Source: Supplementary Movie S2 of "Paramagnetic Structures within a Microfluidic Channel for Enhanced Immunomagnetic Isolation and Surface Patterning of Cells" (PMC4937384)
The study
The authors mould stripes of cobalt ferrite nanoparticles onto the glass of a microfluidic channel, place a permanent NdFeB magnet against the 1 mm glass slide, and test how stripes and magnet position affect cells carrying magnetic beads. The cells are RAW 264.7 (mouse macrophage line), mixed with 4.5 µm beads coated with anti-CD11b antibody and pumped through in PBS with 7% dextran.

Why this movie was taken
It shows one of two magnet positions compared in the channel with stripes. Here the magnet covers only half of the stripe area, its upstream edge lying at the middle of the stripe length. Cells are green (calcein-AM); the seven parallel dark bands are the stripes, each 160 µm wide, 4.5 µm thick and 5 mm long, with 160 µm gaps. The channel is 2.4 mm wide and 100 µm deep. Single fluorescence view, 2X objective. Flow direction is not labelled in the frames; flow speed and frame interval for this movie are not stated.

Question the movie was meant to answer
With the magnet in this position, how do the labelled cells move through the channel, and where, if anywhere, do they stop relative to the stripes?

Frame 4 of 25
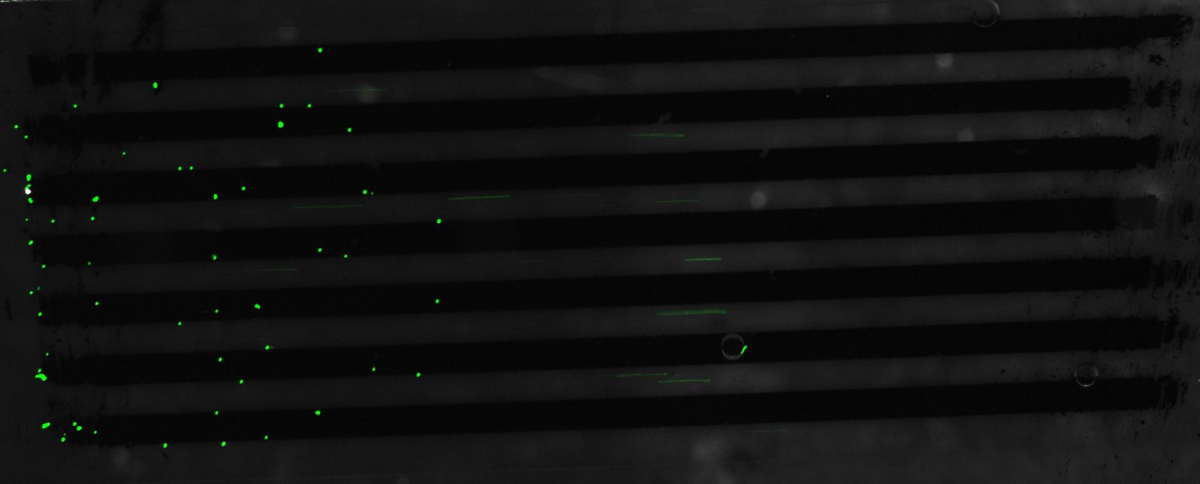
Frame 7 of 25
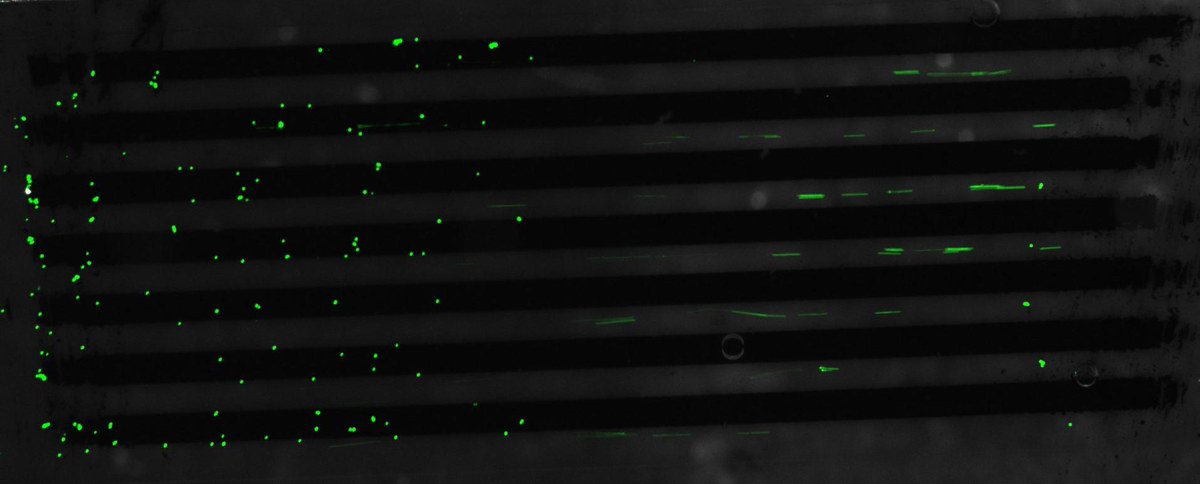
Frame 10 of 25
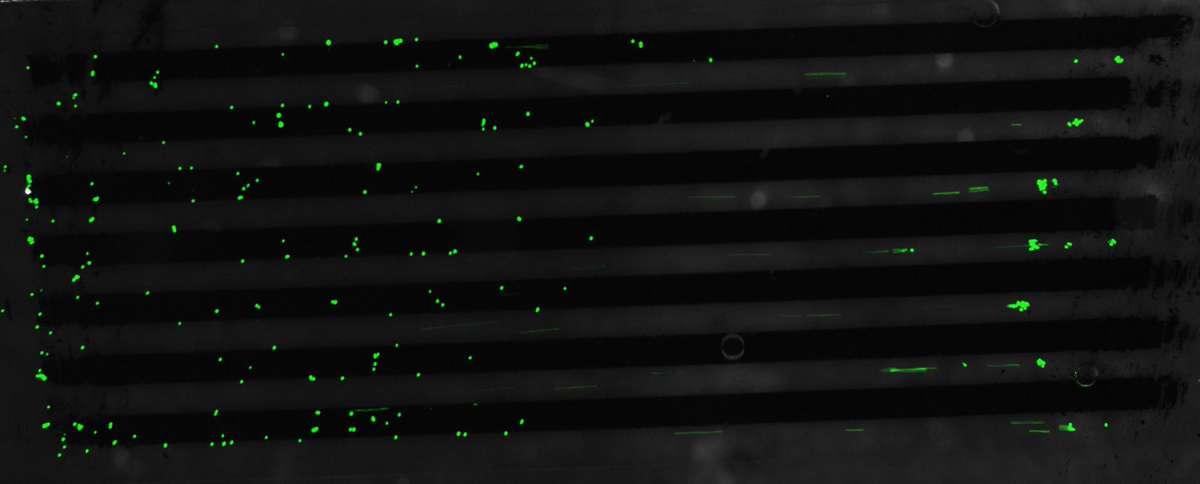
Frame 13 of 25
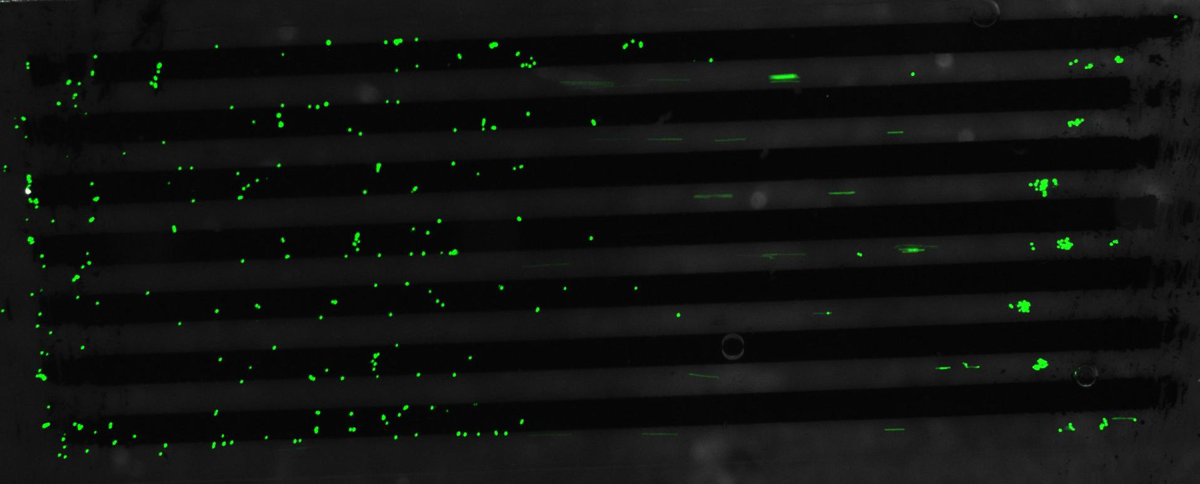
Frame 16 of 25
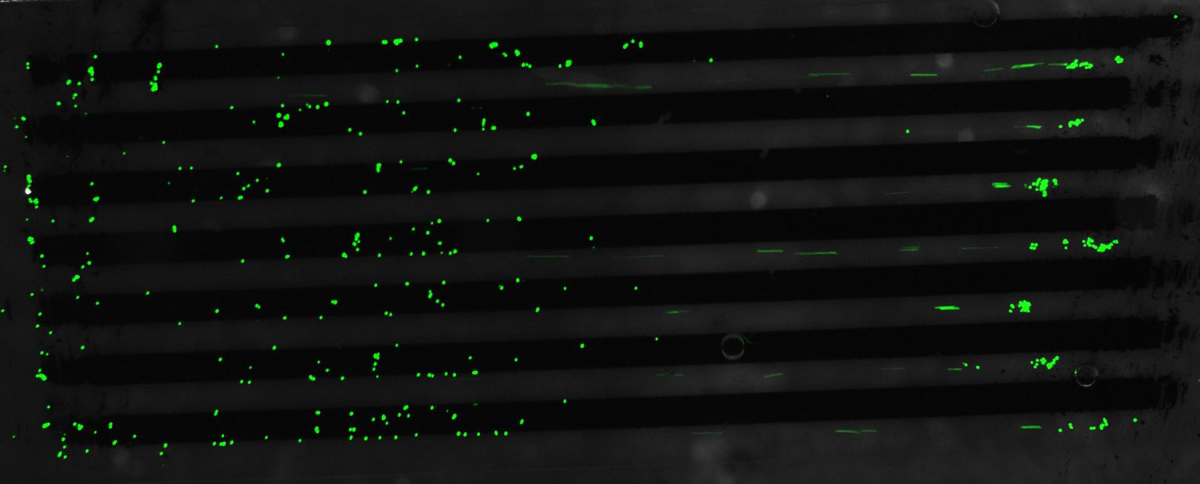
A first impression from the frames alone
Macrophages switch from stripe-bound to gap-bound near the magnet edge, perhaps because the vertical field reverses over remanent stripes. Seen: upstream of the magnet edge nearly all held cells lie on stripes or their borders. Beyond it, cells travel and stop only in gaps and the outer margin, and few stop at the changeover. The notes offer a turning field or upstream depletion of stripe-side cells. A sharper idea: outside the edge of a magnet magnetised through its thickness, the vertical field has the opposite sign to the field above its face. Cobalt ferrite can be magnetically hard. If the stripes kept an earlier magnetisation, they would attract beads where the field is parallel to it and repel them where it is opposed. The sparse changeover would then lie where the vertical field crosses zero. Stripe remanence and magnet orientation are not given, so this is inference.

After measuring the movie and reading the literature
Cells leave stripes for gaps under magnet
In one movie, bead-carrying cells stop on magnetic stripes just before the magnet but gather in the gaps between stripes beneath it; the authors already report this switch, and the suggestion that stripes keeping an old magnetisation cause it does not fit the calculated field.

The tests that would decide the cause cannot be run on these movies: no magnet is flipped, no stripe magnetisation is measured, and no cell is released over a covered stripe. What follows separates the pattern, which is seen, from its cause, which is not.

The first reader's pattern is there, in one movie. Upstream of the magnet, at x 200-550, 168 of 169 held objects lie on stripes or their borders; near the downstream ends, 19 of 20 lie in gaps; only four lie between x 650 and 950. Under the magnet, 321 of 322 moving streaks keep to gaps or the outer margin, spread over all seven lanes. A background step absent from S1 puts the magnet edge near x=600 (inference).

The switch is not clean. At x 550-650, 50 of 53 streaks are already in gaps while all 19 held objects are on stripes or borders. Loss of stripe-side cells upstream may therefore contribute. Alone it struggles, because moving cells keep narrowing to gap centres (SD 5.5 to 2.1 px) and tilt inwards at x 600-1000, though that tilt is weak and undetected further upstream. S3, without stripes, lacks the pattern. In S1, 8 of 10 objects past the stripe ends are in gaps and none on stripes, compatible but few.

The polarity idea is not supported. For the stated magnet, the vertical field crosses zero 2.2 mm outside the edge, not at the changeover, and the reversed field is only about 15 mT. None of 16 mixes of uniform remanence and soft response gives the observed order. Remanence opposed to 0.2-0.4 T would also exceed the roughly 75 mT coercivity reported for such particles. Non-uniform remanence was not modelled and no hysteresis loop is published, so this is unlikely, not disproved.

The source paper already reports the switch in text, Fig. 4c,d and Fig. S1b, with a soft-stripe model; Figs 1-3 add only the setup and capture rates. My simplified version with its permeability of 200 reproduces the switch without remanence. But it needs about 48 T of magnetisation, against a limit near 0.5 T, and realistic saturation gives stripe attraction under the magnet, opposite to the movie. My model is approximate and unconverged, so this is a lead.

The pattern is confirmed and published, the remanence reading is unsupported, and the cause is open. What is left as new is small: measured centring of moving cells, and a question about the published model.

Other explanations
(1) Remanent stripes with the vertical field reversing outside the magnet (first reader), about 5%.
FOR: opposed remanence of 0.1 T would repel beads (up to -2 mT); 10 nm cobalt ferrite can be hard; the paper shows no hysteresis loop.
AGAINST: for the stated cube at 1 mm, the vertical field crosses zero 2.2 mm outside the edge (0.55 mm even at 0.2 mm spacing) and the reversed field is at most 15 mT (36 mT at 0.2 mm), so it does not fall at the changeover. Of 16 combinations of uniform remanence and soft response, none gives stripe binding upstream and gap binding under the magnet; those that switch mostly do the reverse. Opposed remanence must survive 0.2-0.4 T, against a reported coercivity of about 60 kA/m (75 mT). The paper states the stripe field is negligible without the magnet and that all cells elute. Non-uniform remanence was not modelled.

(2) Upstream depletion alone, about 15%.
FOR: at x 550-650 held cells are 19 of 19 on stripes or borders while 50 of 53 streaks are in gaps; no tilt was detected at x 400-600.
AGAINST: does not explain narrowing from 5.5 to 2.1 px or inward tilt at x 600-1000. The tilt is weak.

(3) Magnet field across the channel, about 15%.
FOR: gap attraction (-6 mT) with saturating stripes.
AGAINST: predicts gaps upstream too; Methods state magnetisation through the depth. A field along the flow predicts stripes everywhere.

(4) Topography (4.5 µm steps, rough stripes), about 10%.
AGAINST: hard to centre cells tens of µm from a step, or start at the magnet. Not tested separately.

(5) Unidentified magnetic cause, about 15%.

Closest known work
Nearest: PMC4937384 (opened; source paper): same movie, same stripe-to-gap switch, with a soft-stripe model. Left as new: only the measured in-flight narrowing to gap centres, and the doubt about the model's magnetisation.
PMC4701312 (opened in passages): reviews moving superparamagnetic beads over magnets of fixed remanence by changing an external field, including a vertical one; the polarity idea's principle, but no cells, cobalt ferrite stripes or magnet edge.
PMC7352500 (opened in passages): about 60 kA/m coercivity for 10 nm cobalt ferrite; material only.
PMC7532536 (opened in passages): cells attach to superparamagnetic squares, not between, under a static field; no switch.
PMC4348664 (opened in passages): in-channel nickel micromagnets for tumour cells; no such switch in the passages read.
PMC12844116, PMC12838995 (search openings only): soft strips deflecting or capturing labelled cells.

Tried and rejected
Stripes hiding cells: rejected. Drift: 0.0 px. Field reversal at the changeover: the computed zero is 0.55-3.1 mm outside the edge for 0.2-1.5 mm spacing. Uniform remanence with or without soft response: 0 of 16 combinations give the observed order. Magnet along or across the channel: neither gives the switch. Saturating soft stripes: no gap binding under the magnet, which counts against the explanation I prefer. Depletion alone: weakened, not excluded. My earlier looser counts were replaced by cells held for three frames. Upstream tilt tests were not significant.

